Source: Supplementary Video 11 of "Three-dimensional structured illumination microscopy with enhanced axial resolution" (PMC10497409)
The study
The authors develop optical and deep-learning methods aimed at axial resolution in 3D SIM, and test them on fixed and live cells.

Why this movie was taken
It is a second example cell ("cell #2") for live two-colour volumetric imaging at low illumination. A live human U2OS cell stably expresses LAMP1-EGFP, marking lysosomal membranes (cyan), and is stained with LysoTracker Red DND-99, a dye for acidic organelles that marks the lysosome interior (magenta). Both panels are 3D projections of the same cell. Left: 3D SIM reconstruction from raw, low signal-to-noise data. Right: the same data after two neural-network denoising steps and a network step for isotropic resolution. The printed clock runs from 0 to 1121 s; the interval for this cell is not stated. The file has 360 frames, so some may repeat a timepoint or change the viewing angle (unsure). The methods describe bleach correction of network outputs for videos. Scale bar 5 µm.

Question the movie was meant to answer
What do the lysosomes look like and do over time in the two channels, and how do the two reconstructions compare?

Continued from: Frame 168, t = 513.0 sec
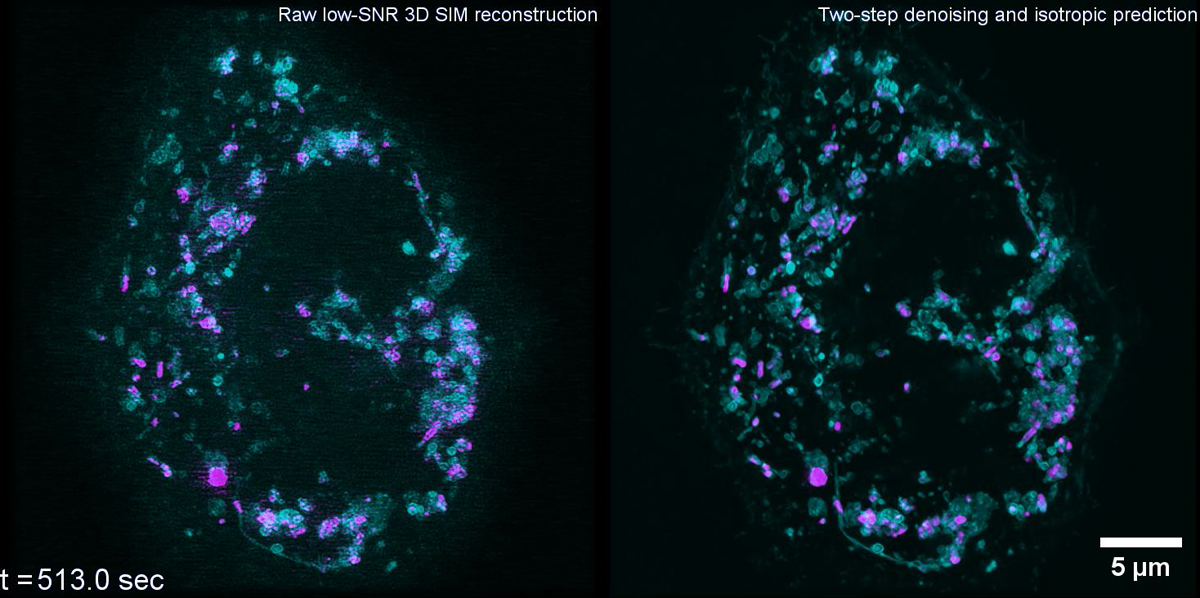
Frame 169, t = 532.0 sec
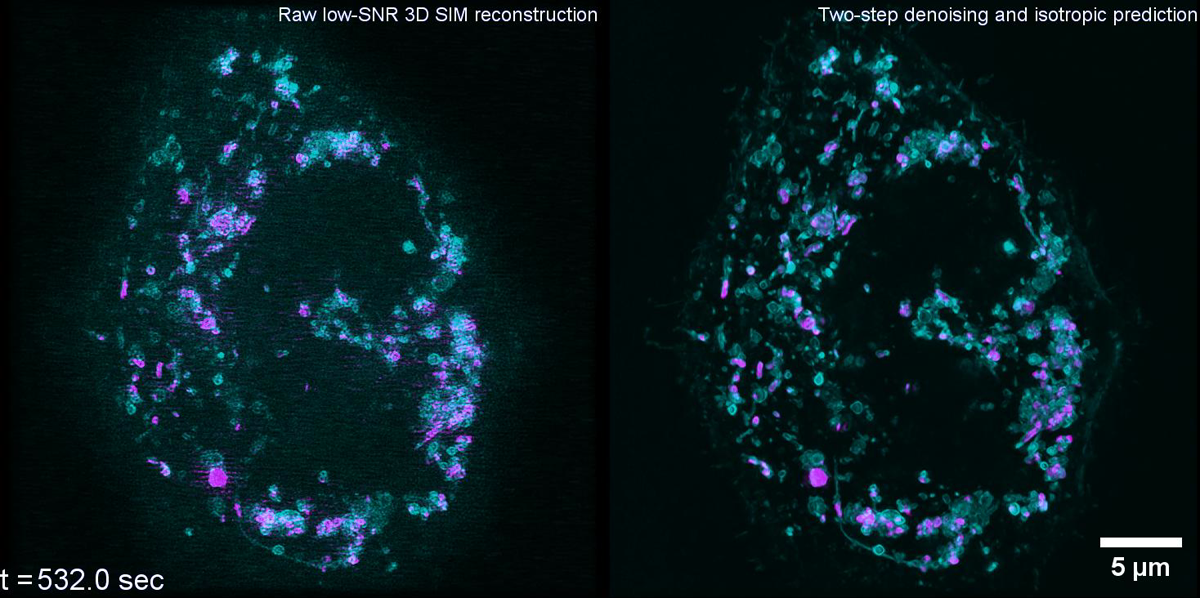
The lysosomes keep their anchored layout over these 19 s, while membrane tubules are reshaped only locally. With the view almost fixed, the strand on the upper nuclear margin keeps its course and its thin thread to the rim cluster. Its dye-containing far end opens into a small loop and the LAMP1 swelling next to it rounds up. Staying linked while its contents shift favours one tubulated lysosome, though separate organelles in a row remain possible.

On the outer flank the dye-filled rod slides a further 0.4 µm or so, still trailed by a LAMP1 strand nearly 2 µm long, as if a motor were drawing membrane out behind it.

At the lower cluster the long curved strand persists, with its dye-filled rod and the dye-poor LAMP1 ring in their usual places. A ring that keeps its seat for minutes is more likely docked on, or part of, the tubule than passing along it. The dye-packed body above persists.

The lone LysoTracker spot over the nucleus stays parked but looks smaller and dimmer. Lost acidity, a change in depth or noise could explain that.

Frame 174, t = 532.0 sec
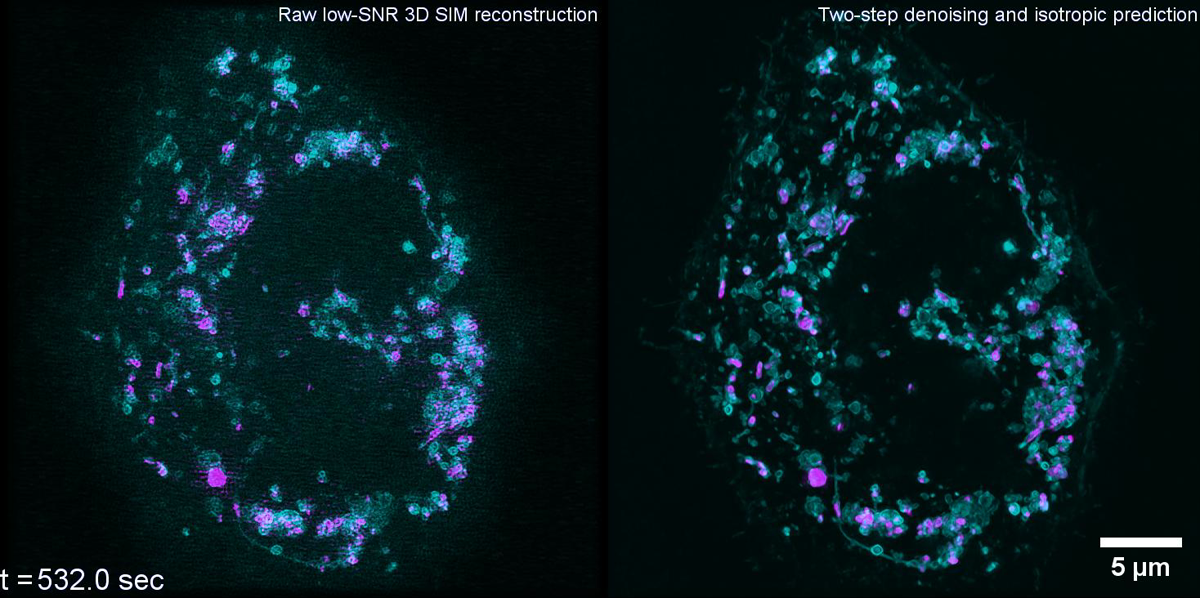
The lysosomes show no new activity here: the clock still reads 532 s and the viewpoint turns only slightly, so nothing can be said about transport, fusion or acidification.

The turn gives weak support to two links described before. On the upper nuclear margin, the LAMP1 strand keeps its thread to the rim cluster. Below the lower dye-packed body, the dye-poor LAMP1 ring stays seated on the long curved strand, which continues on both sides of it. That fits a vesicle docked on, or a swelling within, one tubule, but so small a turn cannot exclude overlap in depth.

The lone LysoTracker spot over the nucleus stays small and dim throughout, so this slight change of view does not explain its faintness. Because every view draws on the same captured volume, noise and real dye loss remain equally open; the next timepoint should help separate them.

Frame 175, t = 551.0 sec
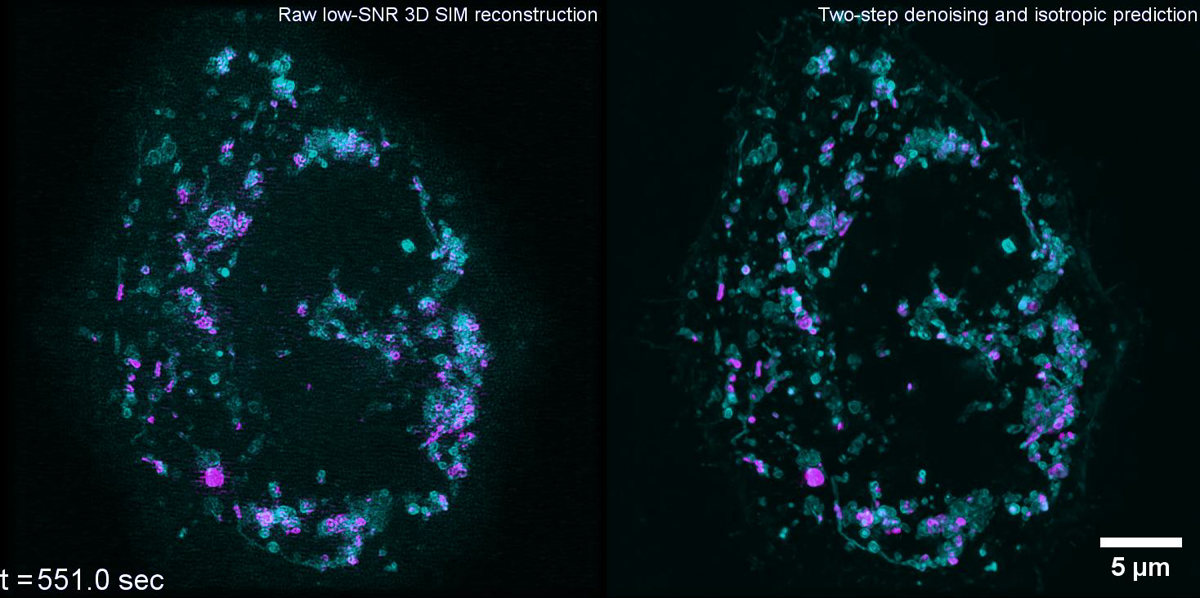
The lysosomes again stay anchored in bulk, with small changes at the ends of LAMP1 tubules. At the lower cluster, the long curved strand is continuous from the cluster past its dye-filled rod to a fine upper end, which now hooks over beside the lower dye-packed body. The dye-poor ring is still seated on it, so it behaves as docked or as part of the tubule rather than as passing cargo.

On the upper nuclear margin, the strand keeps its course and its thread to the rim cluster, and its looped dye-containing end has closed up. The outer-flank rod has almost stopped, still with its LAMP1 trail. The file's apex keeps its short stalk, a thin neck ending in a small LAMP1 bulb, and a second fine spike points from beside it.

The lone LysoTracker spot over the nucleus has regained its earlier brightness without moving. Its dimness 19 s ago was therefore probably noise or a brief change of focus or depth, not lasting loss of acidity.

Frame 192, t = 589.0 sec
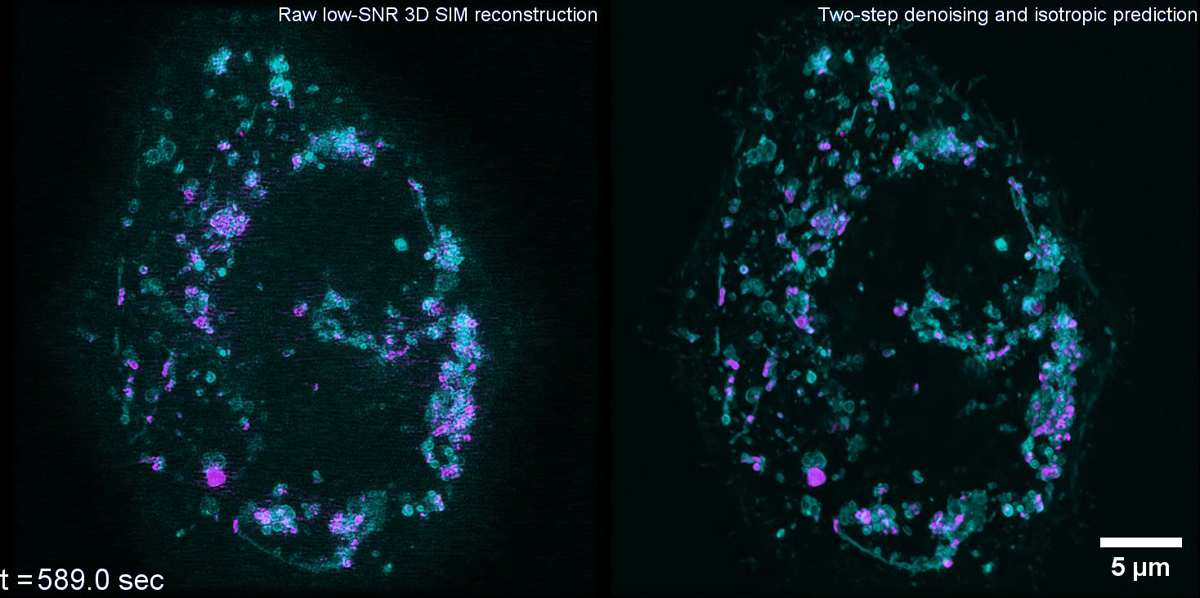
The lysosomes remain anchored in bulk while the long tubule at the lower cluster is trimmed back. Its fine upper stretch, hooked at 551 s, is shorter at 570 s and gone at 589 s, a loss of at least 2 µm. Meanwhile the dye-filled rod slips nearly 1 µm along the strand and becomes its free end. The dye-poor ring also leaves its seat by 570 s. Retraction after the pulling motor lets go would explain the shortening and the sliding together; scission beyond the rod is another possibility. The rest of the arc stays as a clear, continuous line.

The strand on the upper nuclear margin stays linked to its rim cluster, but its dye-containing end swings aside and a dye-poor LAMP1 limb opens beside it by 589 s.

At the file's rim-facing end, a compact LysoTracker spot gives way by 570 s to a dye-filled form about 1.5 µm long, fitting a lysosome being stretched or two lying end to end. The apex keeps its stalk and bulb throughout.

The lone LysoTracker spot and the bright dye-poor LAMP1 body drift in opposite directions as the view turns, suggesting different heights rather than transport.

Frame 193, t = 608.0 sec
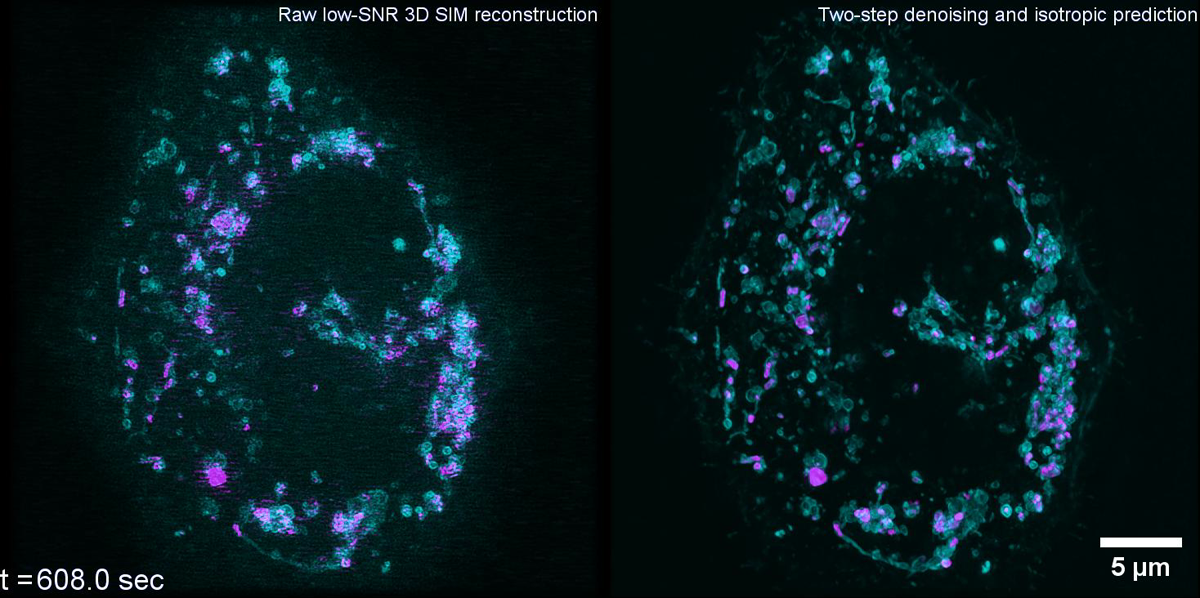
The lysosomes stay anchored in bulk, and this step shows new membrane being drawn from the file. A straight LAMP1 tubule about 2 µm long now projects from the dye-containing lysosome at the file's apex toward the rim, where only a short stub stood at 589 s. Fast extension by a motor is plausible. The older stalk and bulb on the other side of the apex persist.

On the upper nuclear margin, the strand keeps its thread to the rim cluster. Its dye-containing end lies obliquely, and the dye-poor limb beside it is now more clearly separate, so two membranes probably meet there rather than one alternately bending.

Near the upper pole, a nearly straight, dye-poor LAMP1 strand about 2 µm long, already present at 570 s, stands beside a dye-poor compartment, and a second, curved one ending in small bulbs is now clear. The first is thus a tubule lasting tens of seconds rather than a fast carrier.

At the lower cluster the arc persists with the dye-filled rod as its free end. In the file, the elongated dye-filled form resolves into a round spot and a rod, more likely two lysosomes than one stretched body. The lone LysoTracker spot stays parked.

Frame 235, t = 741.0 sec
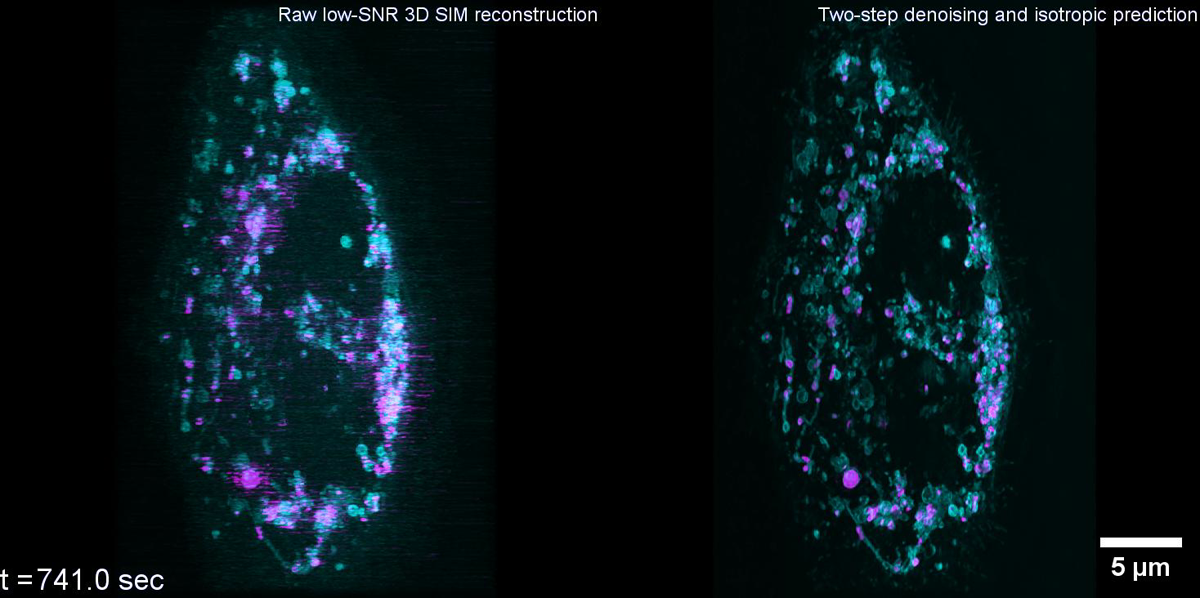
The lysosomes keep their bulk layout, and the narrowing of cell and nuclear clearing is again the tilting view. The middle dye-packed body now fades: its LysoTracker signal falls by about a third over this interval while the lower body's falls about 5%. Deacidification, leakage or dispersal could explain that, and uneven bleaching cannot be excluded; LysoTracker Red bleaches readily in other SIM work (PMC7254985).

Tubules keep turning over. The straight tubule from the file's apex lasts through 646 s and is gone by 665 s, about a minute after it appeared, while the stalk and bulb remain. At the lower cluster the arc persists with its dye-filled rod, and from 684 s a fine LAMP1 thread continues beyond the rod to a dye-poor compartment under the lower dye-packed body. It may have regrown along the same track, or joined another strand.

Above that body, a dye-filled rod about 1 µm long keeps its level while a weaker neighbour separates from it sideways, so they are two parked lysosomes pulled apart by parallax rather than one shortening. In the file, the spot and rod likewise stay separate. Dye streaking beyond the rim clusters in the raw view is reconstruction noise, not lysosomal leakage.

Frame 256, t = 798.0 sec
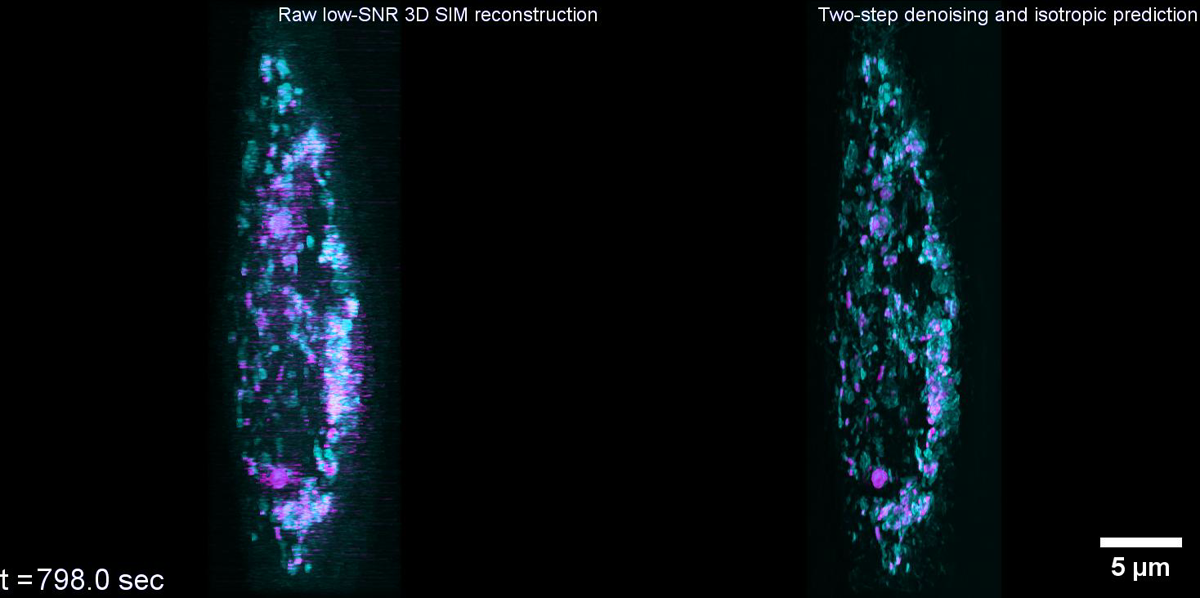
The lysosomes stay anchored in bulk as the view tilts back toward edge-on, so the narrowing cell and closing nuclear clearing are not contraction. Little real movement can be read here. The LysoTracker-filled rod about 1 µm long above the lower dye-packed body keeps its level at every timepoint. It passes behind a LAMP1 ring near 741-760 s and emerges on the ring's other side, so this is overlap at different depths, not docking, arrival or stretching. A lysosome that holds still for minutes while its neighbours shift is probably tethered.

The dye-poor LAMP1 body closes smoothly on the upper rim cluster without changing level, again fitting different depths rather than docking. The lower dye-packed body keeps its compact fill.

The lower cluster's arc folds into a narrow V but is still traceable at 798 s, with its dye-filled rod on one limb. Its apparent shortening is foreshortening, so the tubule persists.

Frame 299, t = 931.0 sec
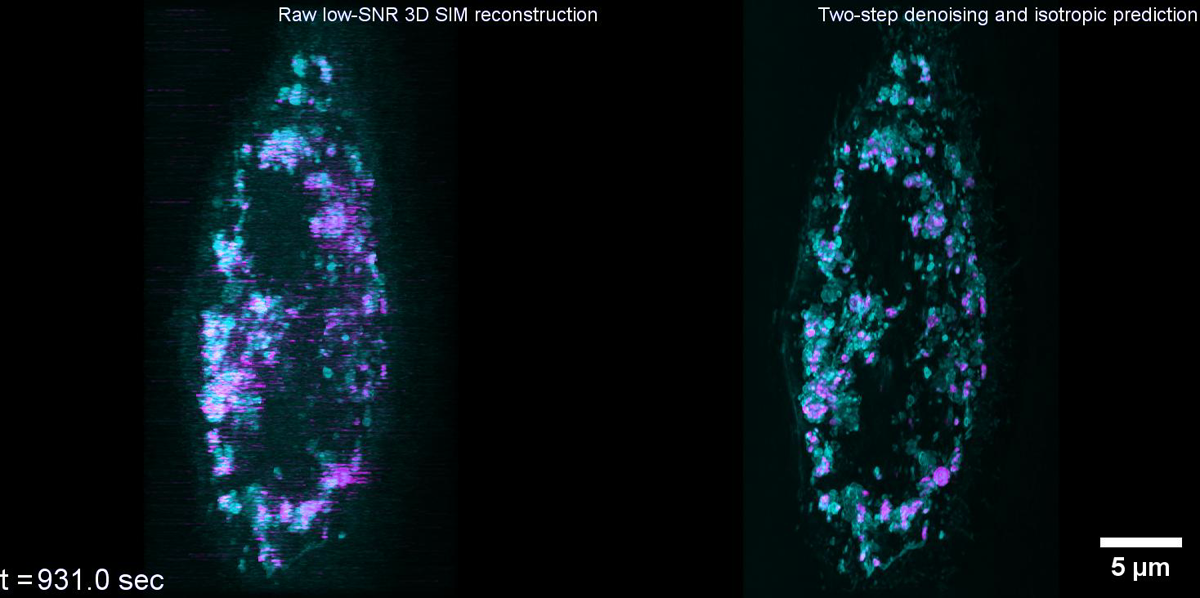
The lysosomes stay anchored as the view passes edge-on near 850 s and reopens from the other side, so the swapped flanks and widening nuclear clearing are viewpoint changes. The rim clusters keep their levels along the axis the turn spares. The lower dye-packed body stays round and compact. Higher on the same flank, the remaining dye-rich structure is a knot of several LAMP1-bounded lysosomes. This cluster was there from the start beside the upper dye-packed body, which has itself lost its bright fill, so the knot is not that body broken up.

Beneath the lower cluster, the thin LAMP1 strand, about 4-5 µm long, is traceable again from about 874 s, with a LysoTracker-filled rod still on its end. The same shape, place and dye-filled rod make it very probably the earlier arc, hidden rather than lost. The strand on the upper nuclear margin also still reaches its rim cluster.

A fine LAMP1 line follows the cell's outer edge beyond the rim clusters, fitting plasma membrane seen obliquely. The parked rod above the lower body cannot be identified securely after the turn.

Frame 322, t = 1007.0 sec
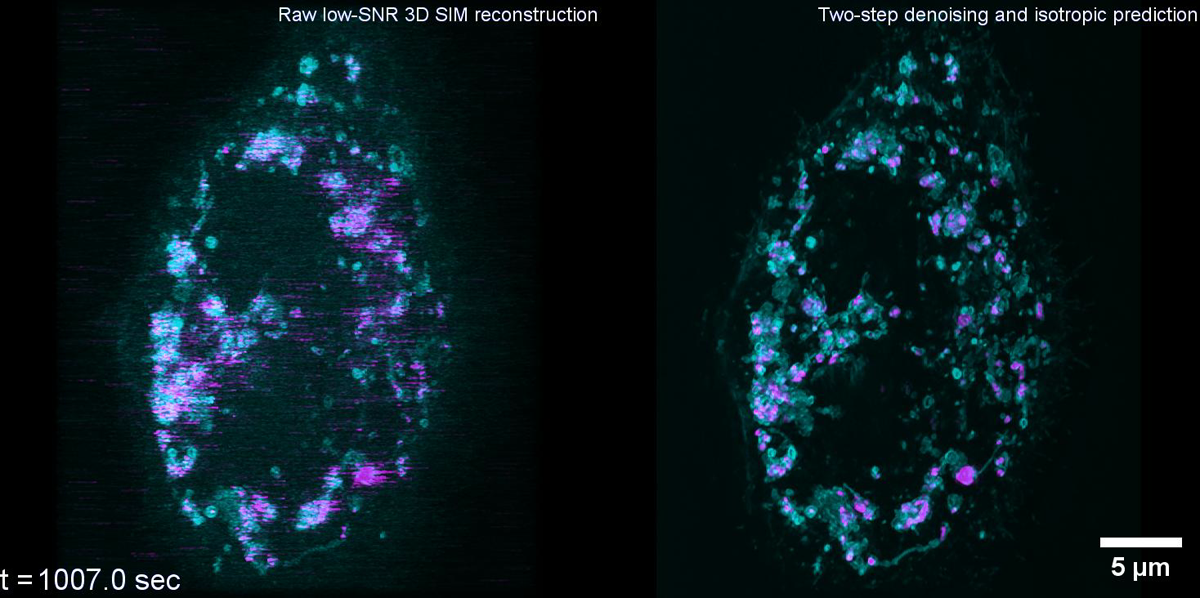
The lysosomes stay anchored, and the cell widens because the view is turning back toward face-on. Keeping their levels for another 76 s, the rim clusters and the lower dye-packed body behave as tethered rather than roaming organelles.

Beneath the lower cluster, the LAMP1 strand lasts through every timepoint and opens into a gently wavy line about 5 µm long, with the LysoTracker-filled rod at its far end and a dye-filled spot where it leaves the cluster. Its gradual lengthening is probably reduced foreshortening rather than growth. A membrane tubule on a stable track fits better than a passing vesicle. The strand on the upper nuclear margin still reaches its rim cluster.

Higher on the flank, the cluster of lysosomes opens into a rosette of several LysoTracker spots around LAMP1 rings, separate from the faded upper body, while the lower body remains single and round. From about 950-969 s a thin LAMP1 line also runs between that body and nearby dye-filled lysosomes. It may be a new tubule, or one only now turned into view. The dye-poor LAMP1 body separates from the upper rim cluster again, as different depths predict.

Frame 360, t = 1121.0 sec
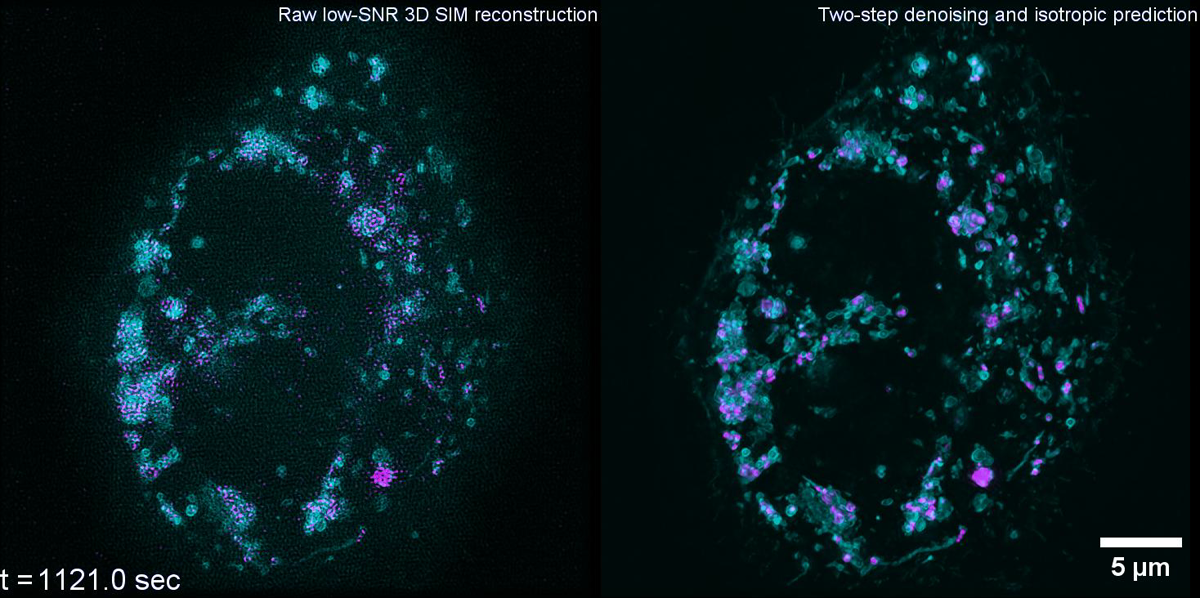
The lysosomes finish the 19 minutes still anchored around the nucleus, with remodelling confined to thin membrane; the widening cell is the view returning to the starting face. The lower cluster's LAMP1 strand persists at every timepoint, ending in its LysoTracker-filled rod, as expected for a tubule on a stable track. By contrast, a lysosome beside the same group draws out a LAMP1 tubule from about 1045 s. It reaches more than 3 µm at 1083-1102 s and is gone at 1121 s, so neighbouring tubules differ widely in lifetime.

The thin line near the lower dye-packed body also lasts, but a gap opens between them as the view turns. My suggestion that it ran to that body was probably overlap; it instead lies beside neighbouring dye-filled lysosomes. The body stays compact and dye-filled next to a separate, dye-poor LAMP1 compartment, with no sign of fusion.

The file meets the main rim cluster through a row of dye-filled spots, again suiting a nuclear groove without proving it. Dye remaining in discrete bodies argues against widespread lysosomal rupture, though bleach correction prevents judging gradual pH change.

